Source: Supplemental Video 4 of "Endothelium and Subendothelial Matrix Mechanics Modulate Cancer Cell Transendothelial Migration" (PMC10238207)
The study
The authors grow human umbilical vein endothelial cells (HUVECs) as a monolayer on a thin collagen gel, add MDA-MB-231 breast cancer cells on top, and film them and the collagen live to measure forces. They compare control, high-collagen and porous gels, longer endothelial culture, and endothelial RhoA knockdown.

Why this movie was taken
It appears to be one of several confocal time-lapses of tumour cells on the monolayer; which condition it shows is not stated. By the paper's colours, green is the tumour cells (LifeAct-GFP, F-actin), magenta the endothelial cells (LifeAct-mCherry, F-actin), and red the dye-labelled collagen. The large panel is the view from above; the right and bottom panels are side views, with collagen to the right and at the bottom respectively. White lines appear to mark the section positions; the yellow lines are not explained. The clock runs from 0 to 285 min, about 15 min per frame. No scale bar.

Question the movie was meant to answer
How do the shape and position of tumour cells, relative to the endothelium and collagen, behave over time?

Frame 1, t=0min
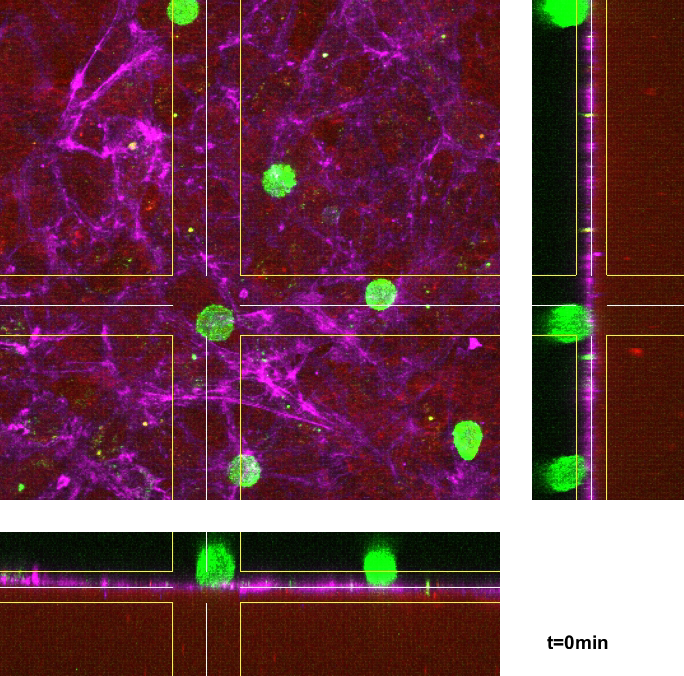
The system is a simplified vessel wall: HUVECs form a thin sheet on collagen, and MDA-MB-231 breast cancer cells have been placed on the side that would face the blood. Endothelial cells normally hold such a sheet together through VE-cadherin junctions coupled to cortical actin, while stress fibres pull on the matrix through integrins. To cross, a tumour cell must attach, generate force with its own actomyosin, and pass between or through endothelial cells to reach the collagen. The experiment asks how tumour cell shape and depth change as these three mechanical partners interact.

At the start, the tumour cells appear to have settled but not spread. Six LifeAct-GFP cells are visible, nearly all round; one near the edge of the field is pear-shaped, perhaps beginning to polarise. In the side views their bodies stand tall above the endothelium and only their bases touch it, so no invasion is evident. The endothelial LifeAct-mCherry forms a thin, nearly flat layer over the collagen, with no obvious dent beneath the tumour cells. Its F-actin is uneven, with thick bundles in some cells and a faint mesh in others, suggesting uneven tension or reporter expression. Actin alone cannot show whether the junctions are sealed.

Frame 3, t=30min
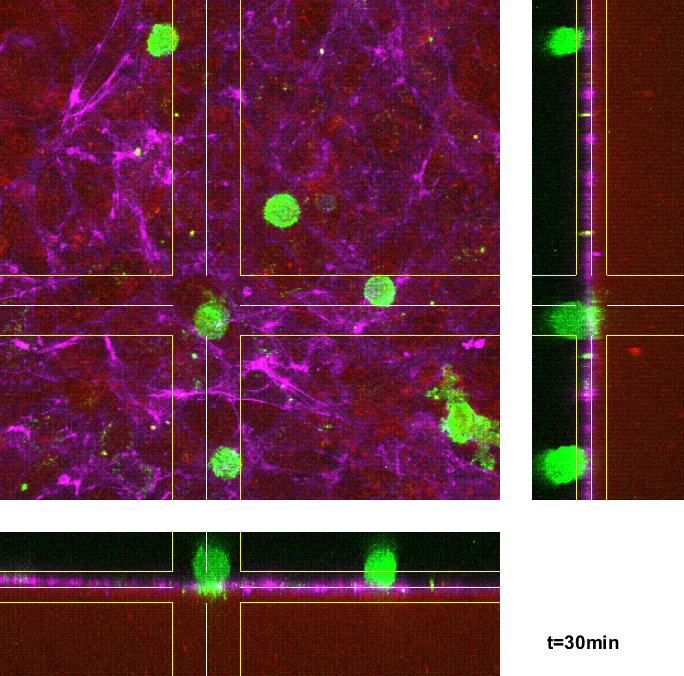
Two tumour cells have moved from resting on the endothelium to actively engaging it, while the other four remain rounded. The pear-shaped cell spread broad, ragged protrusions in several directions by 15 min, then extended them into longer arms on opposite sides by 30 min, supporting the earlier hint of polarisation. Such fast, irregular fronts probably reflect Arp2/3-driven actin assembly gripping new adhesions. No section crosses this cell, so its depth is unknown.

The cell at the section crossing is the first to probe downward. A small F-actin-rich foot at its base at 15 min becomes, by 30 min, an uneven set of protrusions through the level of the endothelial actin into the top of the collagen, seen in both side views. Its body is still above the sheet. From above, a protrusion reaches into a neighbouring patch poor in endothelial F-actin that was already there at 0 min, possibly a thin cell region. Three of the four rounded cells shifted by about half to one cell diameter in different directions, suggesting loose attachment; the collagen shows no clear dent.

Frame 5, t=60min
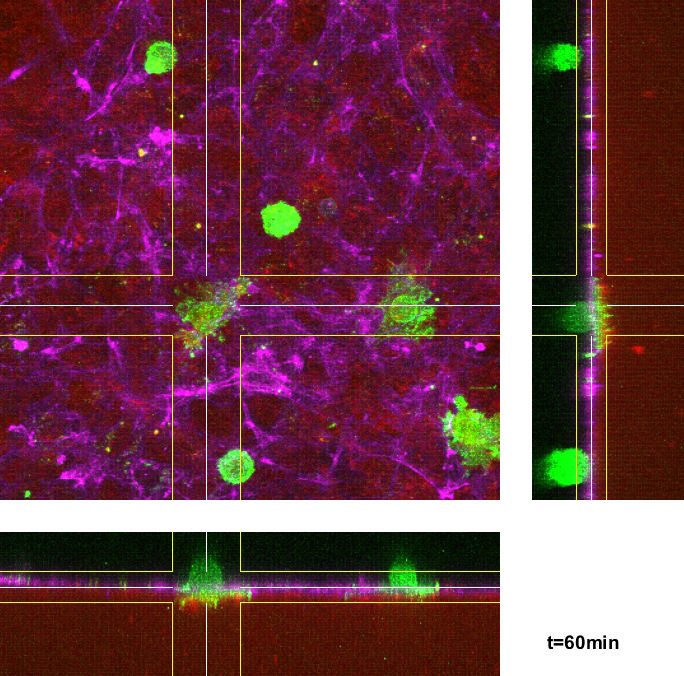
The tumour cell at the section crossing has moved from probing to opening the endothelium and spreading beneath it. Its foot deepened slightly by 45 min, then by 60 min widened into a ragged LifeAct-rich layer below the endothelial actin, while a narrow slit almost free of endothelial F-actin opened under the body. The share of its LifeAct above the sheet fell from about 60% at 30 min to about 30% at 60 min, so much of the cell's actin moved down early, probably as new adhesions on collagen gave traction. Collagen signal brightens just under this base, which would fit local compaction by pulling.

A second cell has begun the same sequence. It was round at 30 min, put out a skirt of protrusions around a still-round body by 45 min, and was broader and lower by 60 min. Its skirt lies mostly at the level of the endothelial actin, so it may be spreading on or within the sheet.

The early spreader drew in its long arms and became broader and more compact. Three cells remain round; one of them became briefly pear-shaped, then rounded again, so attachment does not immediately commit a cell to spreading.

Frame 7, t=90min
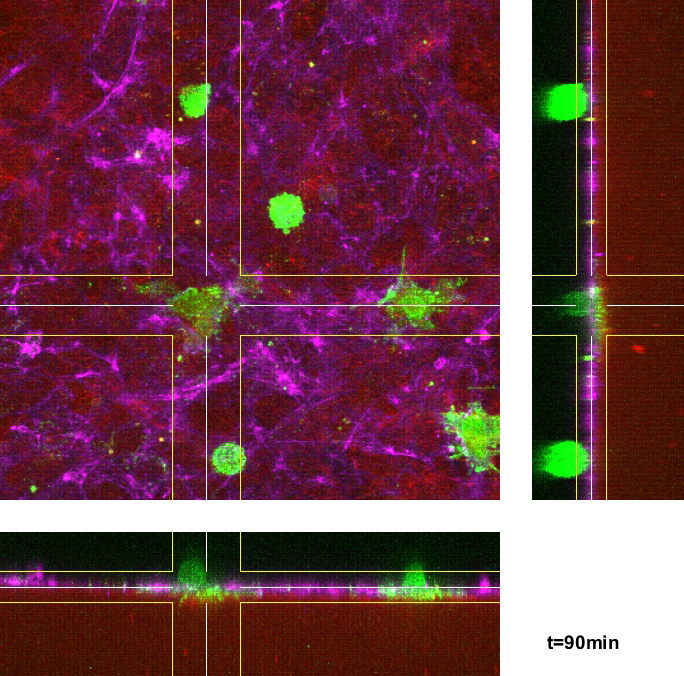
The second tumour cell now breaches the endothelium, repeating the first cell's sequence about 45 min later. At 75 min a compact LifeAct-rich foot appears directly under its body, below the endothelial actin. By 90 min that foot has become a broader, ragged layer at the top of the collagen, and the body above is lower and narrower. Its even skirt has meanwhile broken into separate arms, including one long, thin protrusion. A local foot followed by sideways spreading suggests that the cell finds or opens a small passage, then gains traction beneath it. Gap widening and passage through an endothelial cell both remain possible.

The first cell has paused rather than finished: about a third of its LifeAct still sits above the sheet, as at 60 min, with the body offset from its base, while a new arm extends sideways. The endothelial F-actin-free slit under it has widened. The collagen beneath it has dimmed from its 60 min peak but stays slightly brighter than alongside, so much of the compaction was temporary.

The early spreader keeps its ragged edge. Three cells remain rounded above the endothelium; one has moved across it, briefly angular, so adhesion there still permits movement. Far from any invader, a clump of endothelial F-actin has rounded up.

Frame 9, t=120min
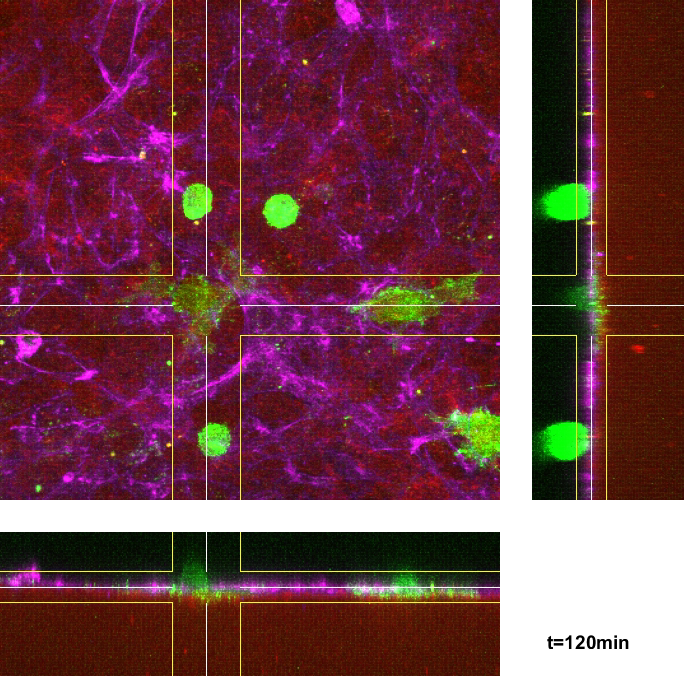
The second tumour cell is settling into the breach and becoming polarised. By 105 min its long thin protrusion has gone and other arms have lengthened. By 120 min one of these has become a broad, ragged front, opposite a narrow tapered end, while the body above has shrunk markedly. In section, the front lies along the top of the collagen, below the endothelial actin, whereas the tapered end overlaps the sheet. The cell probably grips collagen at its front and pulls its body down and forward.

The first cell resumes sinking, though its body still projects above the sheet. By 120 min the body fills an oval opening about as wide as itself, where endothelial F-actin falls to background. Beside it, an endothelial bundle curves around a second, paler patch that keeps faint F-actin, so that patch is probably thin endothelium rather than an open gap.

Three cells remain rounded above the sheet. One travels about three cell diameters without spreading while its nearest rounded neighbour barely moves, so uniform flow is unlikely; weak attachment or amoeboid-like crawling could explain it. Two compact endothelial bodies are now evident away from the invaders: one bulges above the sheet, and another has entered from the field edge.

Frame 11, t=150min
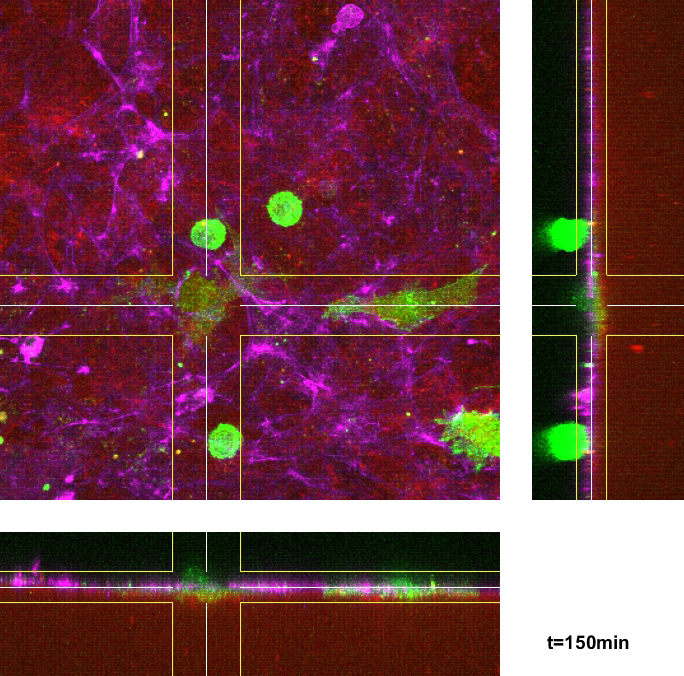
The second tumour cell is flattening into the sheet and spreading at both ends. By 135 min its tapered end had begun to push outward, and by 150 min it is a ragged, LifeAct-rich fan, so the front-to-rear polarity I described was not stable. The opposite arm has merged smoothly with the body into a spindle. In section, the body above has sunk, and most of the cell lies as a thin layer at or just below the endothelial actin, probably held by adhesions pulling at both ends.

The first cell still has a low remnant above the sheet, its side arms are fainter, and its body still fills the opening in the endothelial F-actin. The bundle around the pale patch beside it persists, but a longer bundle farther from the cell breaks up between 135 and 150 min, leaving a cluster that bulges above the sheet, perhaps from local retraction. The endothelial body that entered from the field edge becomes a rounded bulb with a beaded tail, which could be blebbing, detachment or stress.

The rounded tumour cell that travelled so far paused until 135 min, then moved another cell diameter to sit next to the first cell without invading.

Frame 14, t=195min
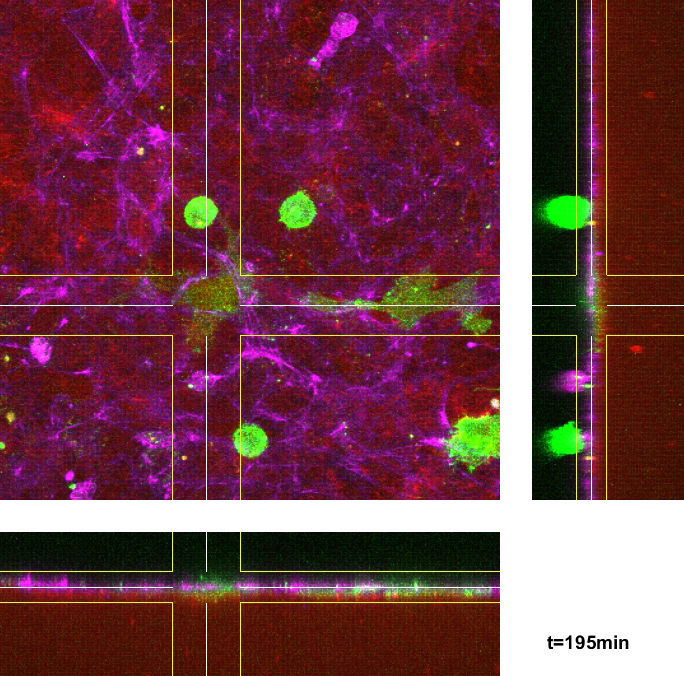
The first tumour cell has brought most of its body down, but into an opening in the endothelium rather than wholly beneath it. Its remnant above the sheet shrinks through 165 min and is low by 180 to 195 min, with a thin LifeAct layer at the top of the collagen. From above, the body is already a smooth oval, probably the nuclear region, with endothelial F-actin at background over it and bundles running round its rim; only its arms overlap endothelial actin. The apparent cover in section is probably this rim, because each side view sums a thick slice. The cell is therefore probably inserted in the sheet.

The second cell, now almost wholly flat, is probing for a path: one end narrows behind a thin neck while the other splits into two lobes by 180 min. Separate adhesions probably pull competing fronts apart.

Endothelial bundles increasingly converge on and curve along the early spreader's edge, and collagen there brightens into streaks, suggesting traction on the matrix by one or both cells. A rounded endothelial bulge also grows above the sheet near the vertical section, consistent with local retraction or detachment.

Three tumour cells remain rounded. One develops short spikes by 180 min, and the one that had approached the first cell moves away, so proximity to an invasion site did not trigger its entry.

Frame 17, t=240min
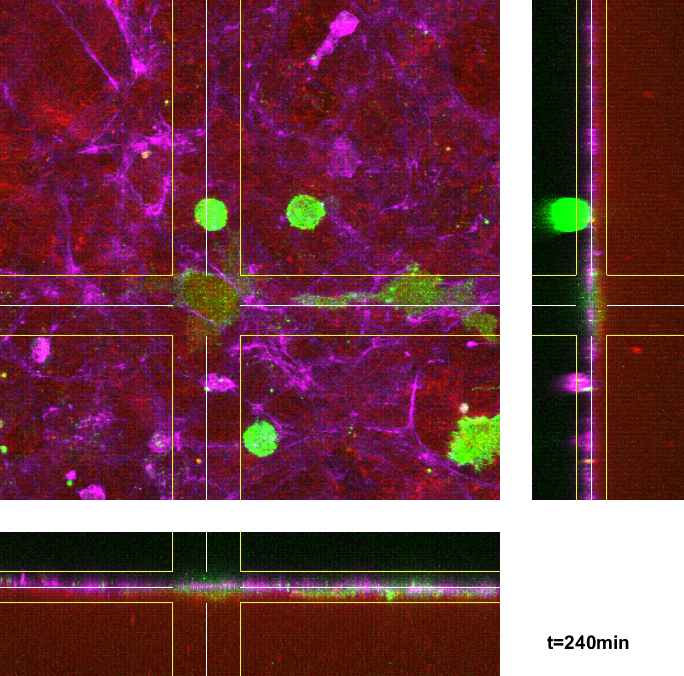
The first tumour cell holds its place within the endothelium. Its oval body grows broader by 240 min, with endothelial F-actin bundles along its edges but none detectable over it, while its side arms remain faint. In section its LifeAct spans the sheet level and the top of the collagen, so part of the cell has crossed, but the body has neither been covered by visible endothelial actin nor moved deeper. Breast cancer cells can be incorporated into brain endothelial layers before crossing (PMC6433661), although there the endothelium covered them.

The second cell keeps a similar share of its LifeAct below the endothelial actin. Its narrow neck thickens and its main body becomes more compact, suggesting contents moving along the cell, and a faint strip of LifeAct still links it to its lobe. Endothelial F-actin overlaps it a little more than at 180 to 195 min, so the sheet may be returning over it.

Endothelial coupling to the early spreader loosens. A bundle at its edge shifts away by 225 min, leaving an actin-poor zone between them, probably through local endothelial retraction; the collagen streaks along that edge weaken by 240 min.

Three tumour cells remain rounded. One vanishes from the vertical section because it moved sideways, not because it invaded.

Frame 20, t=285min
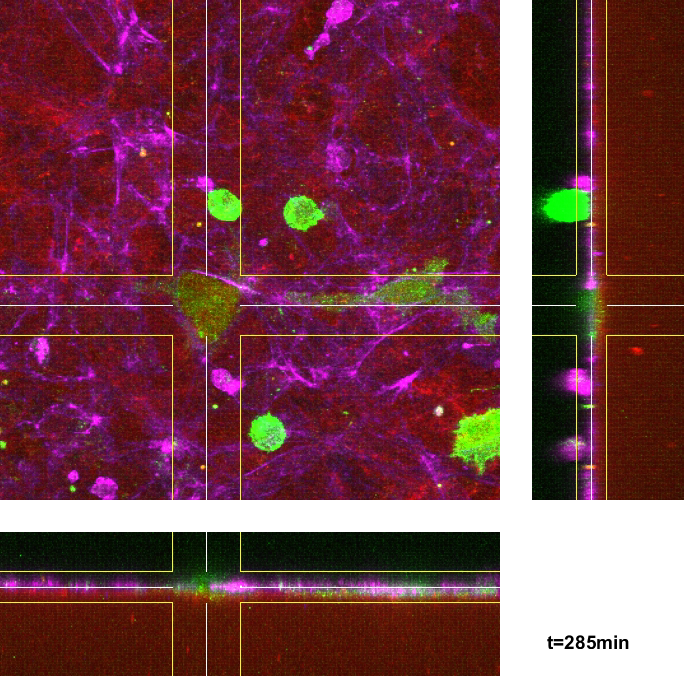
Both invading tumour cells keep remodelling at the endothelium–collagen interface without going deeper. The first changes from a smooth oval to a wedge by 270 to 285 min, with a strong endothelial bundle along one edge, suggesting uneven traction. Its body still fills a hole in the endothelial F-actin, and in section by 285 min LifeAct occupies the break in the sheet, rising slightly above it. The opening has therefore not visibly closed some four hours after the first breach. The second becomes more spindle-shaped and extends a new lobe. Endothelial F-actin over its outline has recovered to about the level of the surrounding sheet, while part of its LifeAct lies below, so it is probably being covered.

Beside the early spreader, an endothelial edge thickens, bows, then collapses into a short cluster by 285 min, probably as contractility overcomes adhesion, and collagen is bright near that edge. The actin-poor zone widens and the spreader sends out sharp spikes. Endothelial F-actin is sparse under the spreader too, so it may rest on collagen, though no section shows its depth. More endothelial bulges rise above the sheet.

Three tumour cells remain rounded on top, one with a small point. Two of six have visibly put part of themselves beneath the sheet, so entry varies between cells sharing one endothelium.

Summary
Tumour cells enter this model vessel wall by extending actin-rich feet through the endothelium, spreading on the collagen and bringing the body down afterwards, probably by pulling on new adhesions. At 0 min, six MDA-MB-231 cells sat on the HUVEC sheet, nearly all round. One, at the edge of the field, spread by 15 to 30 min and stayed spread, but no section shows its depth. The cell at the section crossing put a foot through by 30 min and widened it beneath the endothelium by 60 min, as a slit free of endothelial F-actin opened under it. The share of its LifeAct above the sheet fell from about 80% at 0 min to 30% at 60 min, paused, then fell to about 20% by 195 min. Its body stayed in an oval opening ringed by endothelial bundles, not visibly covered even at 285 min. A second cell breached at 75 to 90 min, was almost flat by 195 min, and was increasingly overlapped by endothelial F-actin by 285 min. Neither went deeper than the top of the collagen. Three cells stayed rounded above the sheet, and at least one travelled several cell diameters.

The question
The movie answers the question partly. Shape and depth change together in the two sectioned invaders: tall and round above the sheet at 0 min, footed below with the body above by 60 to 90 min, and thin at the endothelium–collagen interface at 195 to 285 min. The three rounded cells remain above throughout, so being round goes with not having entered. The early spreader is unresolved: endothelial F-actin is sparse under it and collagen beside it brightened into streaks at about 165 to 225 min, which hints at contact with collagen, but its depth is unseen. Collagen under the first cell was brightest at 60 min and only slightly raised later, so lasting deformation is weak there. The side views sum thick slices, so overlap in them does not prove that one cell covers another. The route, junction state, forces and effect of the gel condition cannot be determined from this movie.

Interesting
1. The first cell's entry had two speeds: much of its actin moved down by 60 min, but the last of its body took until about 180 to 195 min and then stayed level with the sheet. The nucleus may be the slow part. The timing is clear; the cause is a guess. In melanoma cells crossing endothelium, the foot forms slowly and the nucleus fails to follow it promptly as it does in leukocytes, yet lamin A/C knockdown did not increase crossing (PMC8157058), so stiffness alone may not explain it. A nuclear label plus myosin inhibition would test it.

2. Rounded endothelial bodies appear from about 90 to 120 min, some far from any invader, and similar ones appear in other movies of this set. They could be detaching or blebbing cells stressed by tumour contact, imaging or culture. I am fairly sure of the bulges but not of their cause, because those movies also contain tumour cells. HUVEC-only controls, lower light exposure and annexin V or caspase reporters would separate these.

3. The two invaders met different endothelial responses: the first remained in an open actin-free hole, while F-actin returned over the second. Near the early spreader, endothelial F-actin bowed and collapsed, widening an actin-poor zone. Local endothelial tension may decide whether a breach closes or opens. Each is one case, and thin endothelium without F-actin could still be present. A VE-cadherin or membrane label, traction maps and endothelial ROCK inhibition before tumour cells are added would test it.

